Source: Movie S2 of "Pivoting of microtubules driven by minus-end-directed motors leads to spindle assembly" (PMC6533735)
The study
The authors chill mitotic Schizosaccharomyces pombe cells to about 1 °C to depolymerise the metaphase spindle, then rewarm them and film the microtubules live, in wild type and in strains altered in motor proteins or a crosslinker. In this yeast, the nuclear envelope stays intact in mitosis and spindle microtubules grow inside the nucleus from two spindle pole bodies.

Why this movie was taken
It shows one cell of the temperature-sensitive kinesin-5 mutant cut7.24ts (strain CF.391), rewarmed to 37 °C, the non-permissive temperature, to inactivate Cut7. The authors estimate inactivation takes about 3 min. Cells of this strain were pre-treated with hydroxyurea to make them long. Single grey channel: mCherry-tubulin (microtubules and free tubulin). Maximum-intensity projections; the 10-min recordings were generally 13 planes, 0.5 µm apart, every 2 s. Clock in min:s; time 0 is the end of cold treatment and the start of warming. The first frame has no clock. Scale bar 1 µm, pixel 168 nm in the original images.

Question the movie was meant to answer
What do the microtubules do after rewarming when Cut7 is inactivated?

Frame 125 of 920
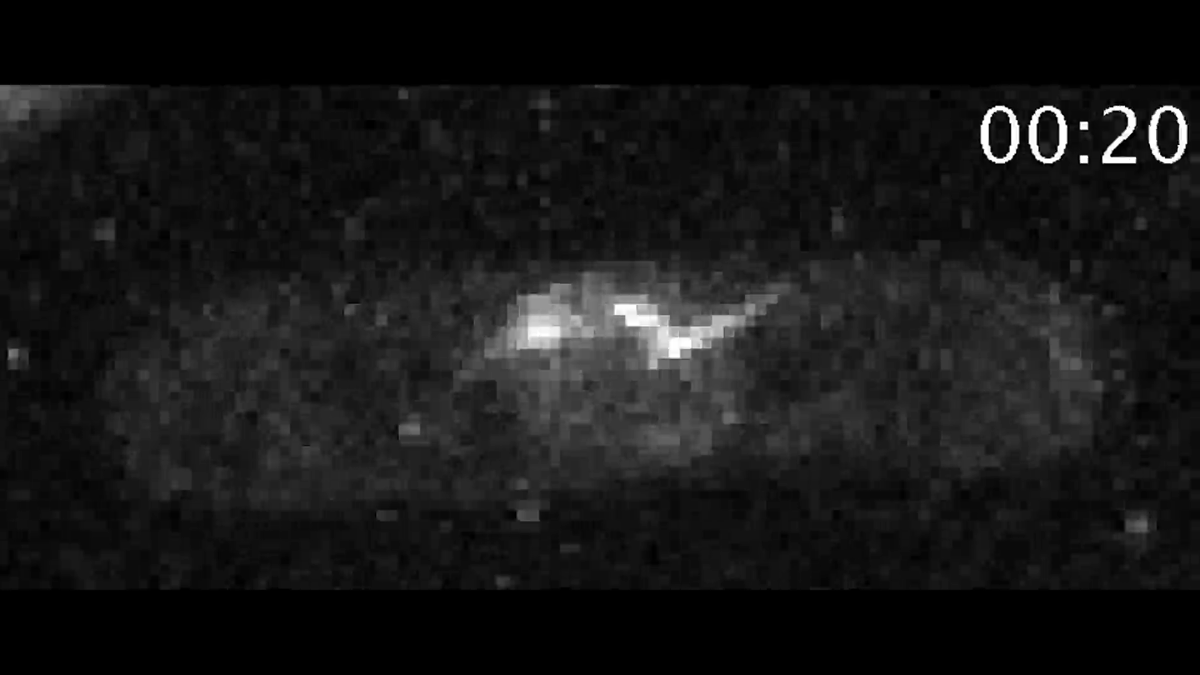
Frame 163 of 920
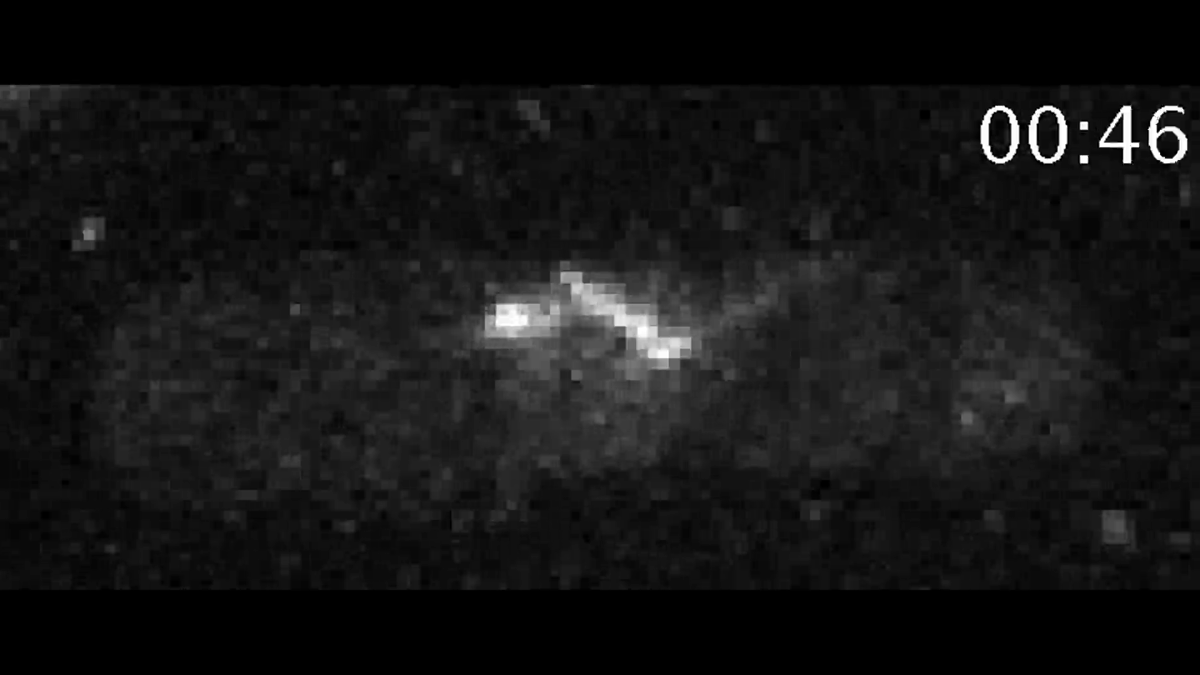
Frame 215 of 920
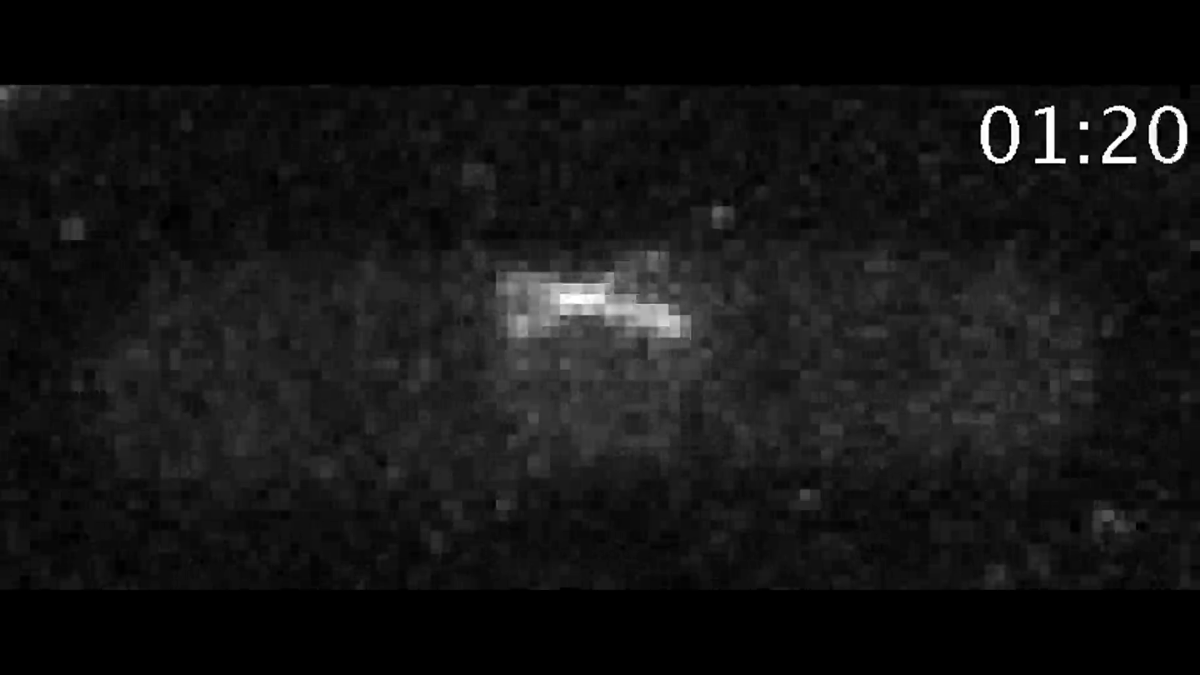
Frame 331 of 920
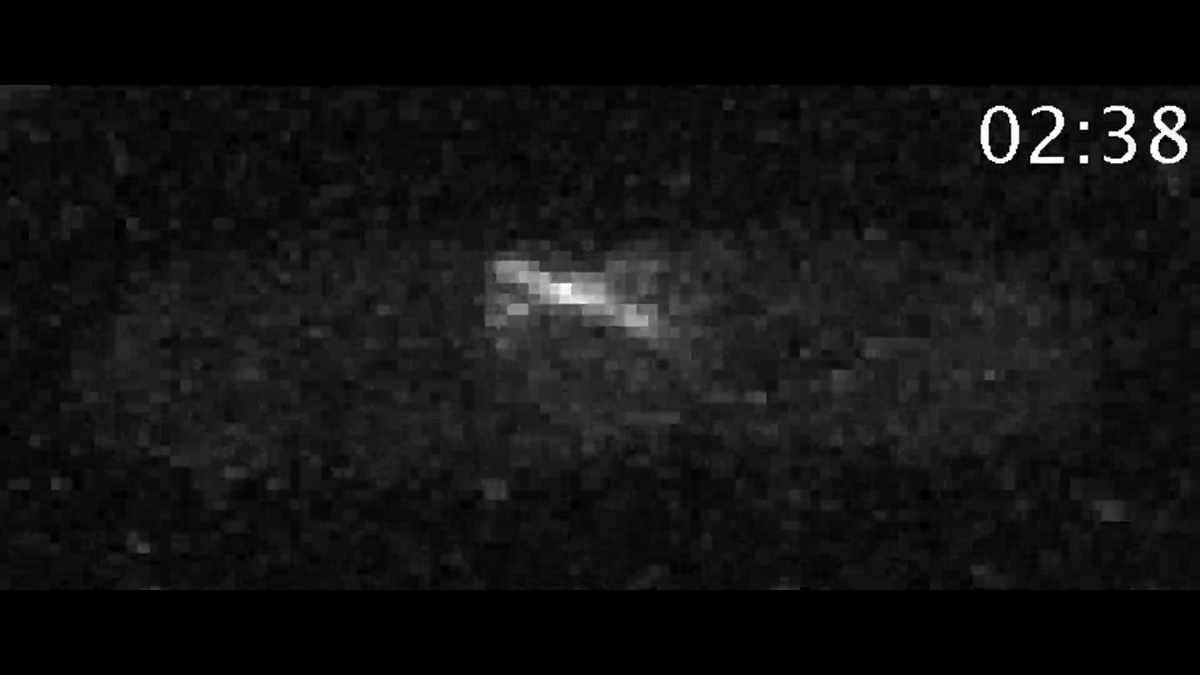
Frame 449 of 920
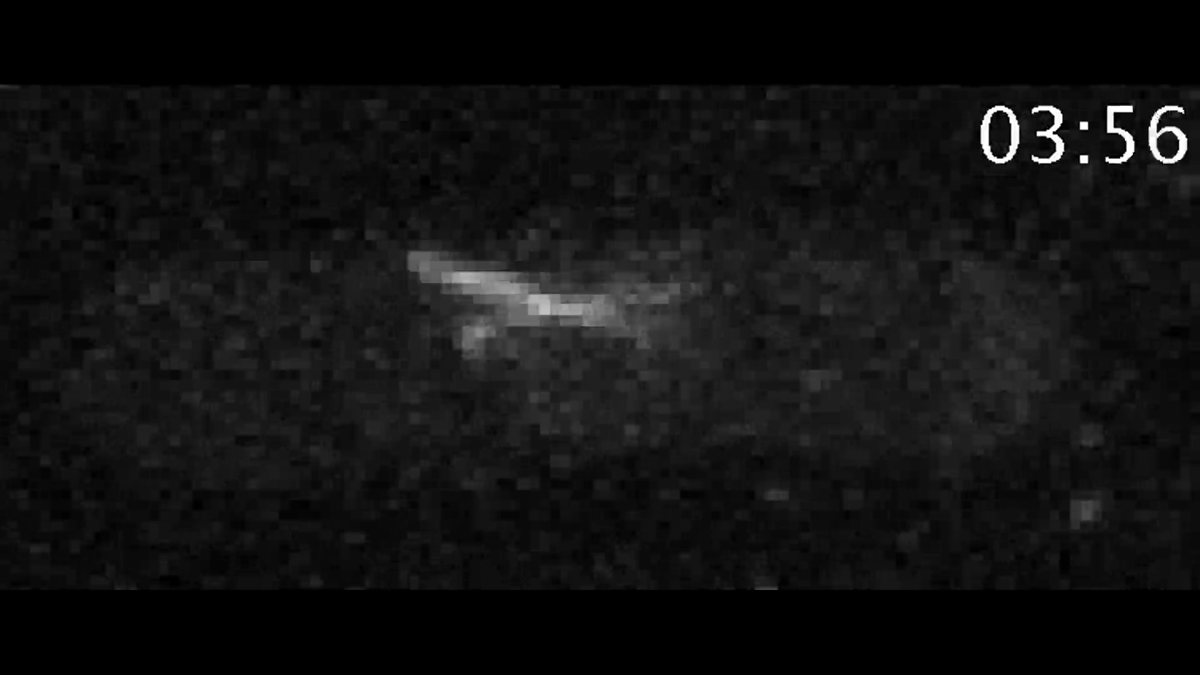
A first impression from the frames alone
Overshoot seems to begin at about one minute, is hidden while the bar is zipped, and reappears in the same place as an arm of the X. Seen: a faint strand leaves the apex at 01:00-01:16, roughly continuing the line of the opposite pole's limb. It is hardly visible in the tight bar at 01:34-01:52. From 02:26-03:18 an arm of the X stands in about the same direction. Inference: microtubules already grew past the overlap while Cut7 was probably partly active. The later X would then be an unzipping or renewed growth of an existing crossed arrangement, not a new defect started by Cut7 loss. This weakens the simple link between inactivation at about 3 min and splaying, and suggests a zip-unzip balance between crosslinkers or minus-end motors and microtubule growth. The strand is dim and seen in projection, so it may not be the same microtubules.

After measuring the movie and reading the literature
Spindle fibres cross, close, then cross again
In one rewarmed yeast cell, fibres from the two spindle ends stuck out past each other at about 76-88 seconds, merged into a single bar for about 45 seconds, and formed an X from about 2 min 25 s; one cell cannot show why, or whether the same fibres came back.

Two things cannot be tested here and limit everything below: whether the late arms are the early microtubules, and whether Cut7 loss opened the X. There is one mutant cell, no pole or plus-end marker, and no wild type at 37 °C.

What is seen, in 1 of 1 cell: a strand stands above the right limb at 76-88 s. A test with a mirrored control finds it in 5 of 6 exposures, against 1 of 6 below the bar; in 0 of 22 during the bar at 96-140 s; and in 23 of 26, against 7 of 26, at 148-200 s. The left side forks at the same times: 6 of 6, 3 of 22 and 25 of 26 exposures. So the figure was an X, then a bar, then an X. The first reader's 01:00-01:16 start is only marginal; the secure window is 01:16-01:28.

Some measurements went against a tidy story. A looser peak count fired equally in its control and was dropped. The late arm's template does not fit the early strand, and the early site is not filled again until 170-180 s; 'same place' means within about 0.2-0.4 µm, and direction is untested. A half-strength strand would be missed in the bar 82% of the time.

Zipping is undecided. The right-hand share of signal fell from 0.108 to 0.103, midway between full zipping (0.108) and full loss (0.098).

Does this weaken the link between Cut7 loss and splaying? Crossing came before 3 min, but the paper says Cut7 was inactive within 3 min, so a bar that fails near 2:25 also fits a fading motor. Crossing before alignment is in the authors' schemes, and their model closes a crossed pair with motors but leaves it crossed with passive crosslinkers. One wild-type cell in the supplement stays crossed and never reassembles, so an X alone is not specific to Cut7 loss. The 2 wild-type movies, at 24 °C, align and stay aligned.

The paper prints this cell at 1:00 and 3:00, so the bar falls between panels. The nearest other paper opened counts unbundled strands leaving the spindle in wild type and a CLASP mutant. What is left as new is small: in this one cell, alignment was reached and then lost, not simply never reached.

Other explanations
Not mutually exclusive.
1. The early strand shrank and the late arm is new growth. For: box share fell about 5% (0.1078 to 0.1028); early site not refilled until 170 s. Against: both sides reopen within one 8-s window. About 45%.
2. The strand stayed but lay too close to the bar, or was too dim, to resolve. For: half-strength injection is missed 82% of the time. Against: full strength would be found 90% of the time. About 30%; this would make the 'hidden' phase partly optical.
3. It is the right pole's outer arm, which shortened and swung up at 46-57 s. For: timing. Against: by 60-75 s the strand joins the apex with a dark wedge before the pole. About 12%.
4. Chance overlap of a microtubule in another plane. Cannot be excluded in projections; a simultaneous left fork makes it less likely. About 10%.
5. Noise or compression. 5 of 6 against 1 of 6 below at 76-88 s, but only 6 exposures. About 5%.
6. Reopening caused by Cut7 loss. Timing fits; wild-type X figures show it is not required. Cannot be tested in one cell.

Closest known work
PMC6533735 (source; opened): same cell and late X; crossed contact before alignment is in its schemes and model. Left as new: an X, bar, X order in this 1 cell, i.e. alignment reached and then lost.
PMC6826280 (opened, passages; nearest other paper): unbundled microtubules leaving the pre-anaphase bar, filmed every 2-3 s and scored over 5 min in wild type, ase1Δ and more in peg1-104 (CLASP). Same: strands leaving a bar. Different: no cold regrowth, no Cut7 loss.
PMC5442317 (opened, passages): Ase1 and Cls1 support spindles lacking Cut7 and Pkl1. Different: no reopening of a single contact.
PMC6325904, PMC7290485, PMC8125374, PMC12520374, PMC6517423: abstracts only; nothing on this sequence there.

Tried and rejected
First ridge search locked on to the main bar. The second hit its 66° limit early and its late template did not match the early strand. The loose column-peak count failed its own mirrored control and was replaced by the matched test. In the first above-bar measure the control below exceeded the strand at 48-72 s (2.2-3.6 against 0-1.2); the nuclear ridge control was also high at 56-72 s (4.8-4.9), so nothing before 72 s is claimed for the right strand. In the matched test the below side also rose to 10.8 at 208-216 s, when the bar finder jumped to the other arm. Polar profile used only as a picture. Bar brightness and box share did not separate zipping from loss.

